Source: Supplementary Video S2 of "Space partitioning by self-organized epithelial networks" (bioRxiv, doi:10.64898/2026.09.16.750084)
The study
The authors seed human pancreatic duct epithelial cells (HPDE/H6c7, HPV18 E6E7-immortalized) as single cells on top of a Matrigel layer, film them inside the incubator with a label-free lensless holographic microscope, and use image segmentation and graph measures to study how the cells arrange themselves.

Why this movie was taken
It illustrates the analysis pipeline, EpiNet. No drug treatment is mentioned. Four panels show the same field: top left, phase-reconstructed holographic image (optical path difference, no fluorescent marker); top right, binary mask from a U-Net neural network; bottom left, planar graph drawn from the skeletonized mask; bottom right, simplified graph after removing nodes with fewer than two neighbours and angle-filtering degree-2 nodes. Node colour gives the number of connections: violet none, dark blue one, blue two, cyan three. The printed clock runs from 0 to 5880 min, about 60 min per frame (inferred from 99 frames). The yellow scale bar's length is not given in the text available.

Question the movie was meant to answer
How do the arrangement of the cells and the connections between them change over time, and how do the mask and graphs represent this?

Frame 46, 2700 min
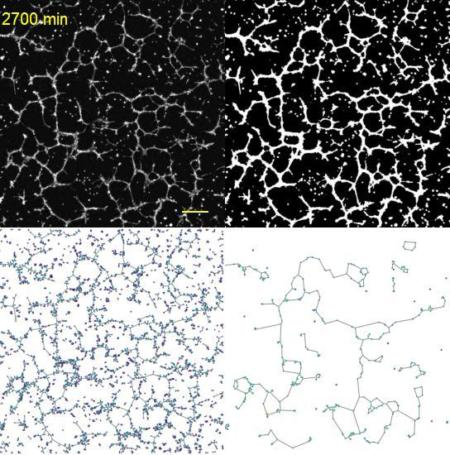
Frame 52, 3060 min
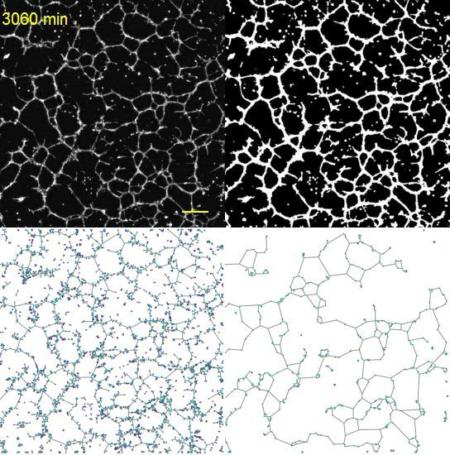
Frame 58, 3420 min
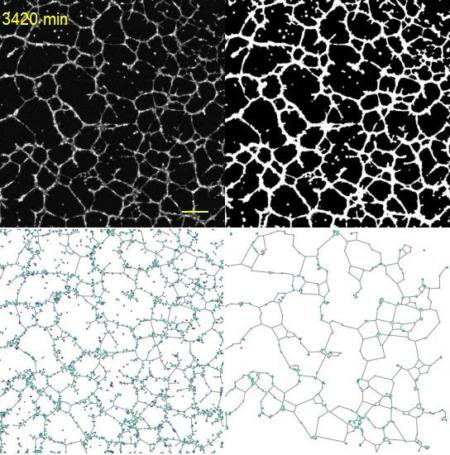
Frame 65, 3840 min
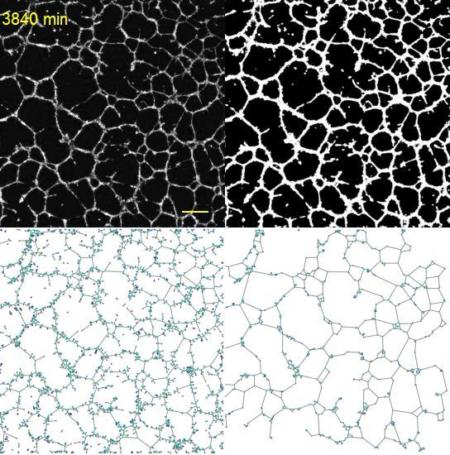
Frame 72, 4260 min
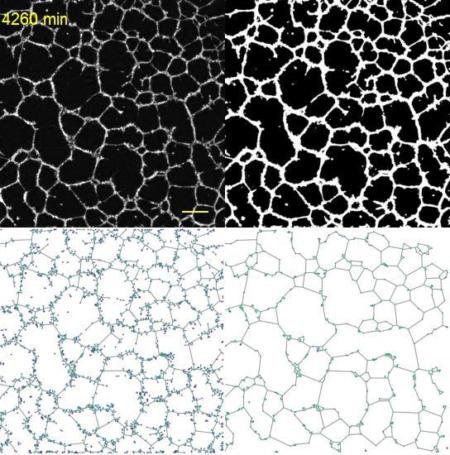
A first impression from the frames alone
Some isolated cells stay in place for a day or more while the mesh moves around them, and could act as natural strain markers. Seen: a lone mask-positive spot sits at nearly the same place in the lower-left polygon from about 2520 to 4260 min, and another in the upper-left polygon from about 4020 to 5340 min. Nearby walls form, thicken and shift meanwhile. Inference: these may be dead, non-adhesive or non-migratory cells that recruitment bypassed. If they are attached to the Matrigel, their lack of drift suggests little lasting gel displacement inside compartments. That would weaken the idea that cords find each other mainly by dragging gel over long distances, and favour crawling or very local pulling.

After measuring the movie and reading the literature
Some lone cells stay put as walls move
While a mesh of pancreatic duct cells rearranges on a gel, 13 of the 20 longest-lasting lone spots moved less than about 40 micrometres in a day or more, but one of the two reported spots drifted about 0.1 mm, the other was finally reached by a sprout, and some of the stillest may be fixed specks rather than cells.

What is untested comes first: no viability dye, bead, depth measurement or cell-free hologram exists here, so neither the state of these spots nor gel strain is known.

As HPDE cells draw into a mesh, almost all single cells are taken up into cords. The first reader noticed two that were not, and proposed that their stillness makes them strain markers.

One case holds. The lower-left spot is followed from about frame 4 (faintly at first) to frame 76, with a net shift of 2.4 px, roughly 45 um. Its phase signal climbs from 78 to 515 grey units, and a side branch then merges with it, as a live cell or small clump might do. Yet between frames 43 and 76 it moved no less than its nearest walls (2.0 against 1.2 px). The other case fails: the upper-left spot travels 5.7 px, about 107 um, while a fainter spot 15 px below stays within 0.2 px. At least one is not a gel marker, or strain is very uneven.

The general pattern is seen. Of 20 tracks lasting a day or more after frame 43, 13 shift less than 2 px and 17 less than local walls. Long tracks are selected to be slow, and 7 of the 20 move 0.4 px or less, so some may be fixed specks. Only 4 brighten clearly. S6 repeats the slow spots in control, ML7 and ML141.

Does this say the gel is still? Only weakly, and only for relaxation. In S2 spots do not follow nearby walls (slope -0.03), although injected spots following at 0.1 were recovered at 0.09. In finer S6 there is slight following in ML7 (0.10, 41 tracks) and ML141 (0.05, 73 tracks); the control interval includes zero (12 tracks). Stronger following near walls is clear only in ML141. During assembly, neighbouring spots in S2 co-move a little, which leaves room for local gel movement when cells first meet. Cell crawling and grip cannot be separated from gel motion.

The paper already separates motile and static cells (Fig 4H), and Figs 2B, 3A and 5A show isolated spots in meshes without following them. The nearest opened work, PMC6834294, tracked Matrigel features moving with A431 cells, the opposite of what the first reader inferred, in a denser and faster assay. What remains new is modest: bypassed spots followed for one to three days against wall motion. Beads beside them, with a viability dye, would decide the matter.

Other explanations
1. Dust, sensor-plane or reconstruction features as the main explanation (about 25%). For: 7 of 20 long tracks move 0.4 px or less, several with little phase contrast; S1 background texture does not move even near a network. Against: mask signal in frames 1-34 at late-fixed positions is not clearly above a jittered null (p 0.17, 0.25, 0.05), a weak test in a crowded field; one fixed spot at (59.3,44.3) is covered by a wall and its mask signal is near background afterwards (17-28 at frames 91-97). 2. Dead or non-adhesive cells (about 10%). Viability unknown; 16 of 20 do not brighten clearly, which does not argue against death for them. Against for the lower-left spot: rising signal and merger. 3. Faithful gel strain markers (about 10%). Against: two spots 15 px apart in one compartment differ by over 5 px in net displacement, so at least one is not a marker or strain is very uneven; crawling cannot be separated from gel motion. 4. Substantial gel movement during assembly. For: PMC6834294 tracked features in Matrigel co-moving with A431 cells; nearby spots in S2 co-move weakly in frames 27-40 (12 h lag C=0.23 below 7 px, 0.18 at 7-15 px, null sd 0.06 and 0.04), through shared gel motion or shared attraction. Against only for relaxation: low following.

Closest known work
PMC6834294 Matrigel patterning reflects multicellular contractility (opened in passages): nearest. Endothelial, mesenchymal and epithelial cells form networks with cell-free holes on Matrigel; tracked ECM features show co-movement of cells and local ECM in A431, read as contraction-driven creep. Same assay type; differs in being denser, taking hours and starting near-confluent, with no sprouting, and in tracking matrix features rather than bypassed cells. It points towards gel movement, opposite to the first reader's inference. PMC8077938 (opened in passages): a model of a motile cell sensing a stationary contractile cell through gel deformation; no network or markers. Source preprint (opened): static HPDE cells over 16 h. PMC6327038 and PMC8115695: abstract openings only; force-driven matrix reorganization in fibrous gels. What is left as new: following bypassed spots for 1-3 days in a relaxing epithelial mesh and comparing them with wall motion. Six searches of open PMC only.

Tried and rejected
Whole-frame phase correlation: zero shift but uninformative, clock and scale bar included; replaced by median spot drift. Fixed-pattern test: no clear excess. Co-motion in S2: none. First shuffle p-values in S6 treated windows as independent; with track bootstrap the control panel includes zero. S6 injected controls gave 0.00 and 0.24-0.26 for true 0 and 0.3, from only 1-14 spots per panel. S2 injected control at 0.3 crashed at the image edge and was not rerun; 0 and 0.1 completed. S1 background texture: no displacement, cannot measure strain. S5 co-motion: none clear. Late S2 spot-spot coherence: 6-36 pairs, no conclusion. Brightening as a general sign of live cells: rejected, 4 of 20 rise and 2 of 20 fall.

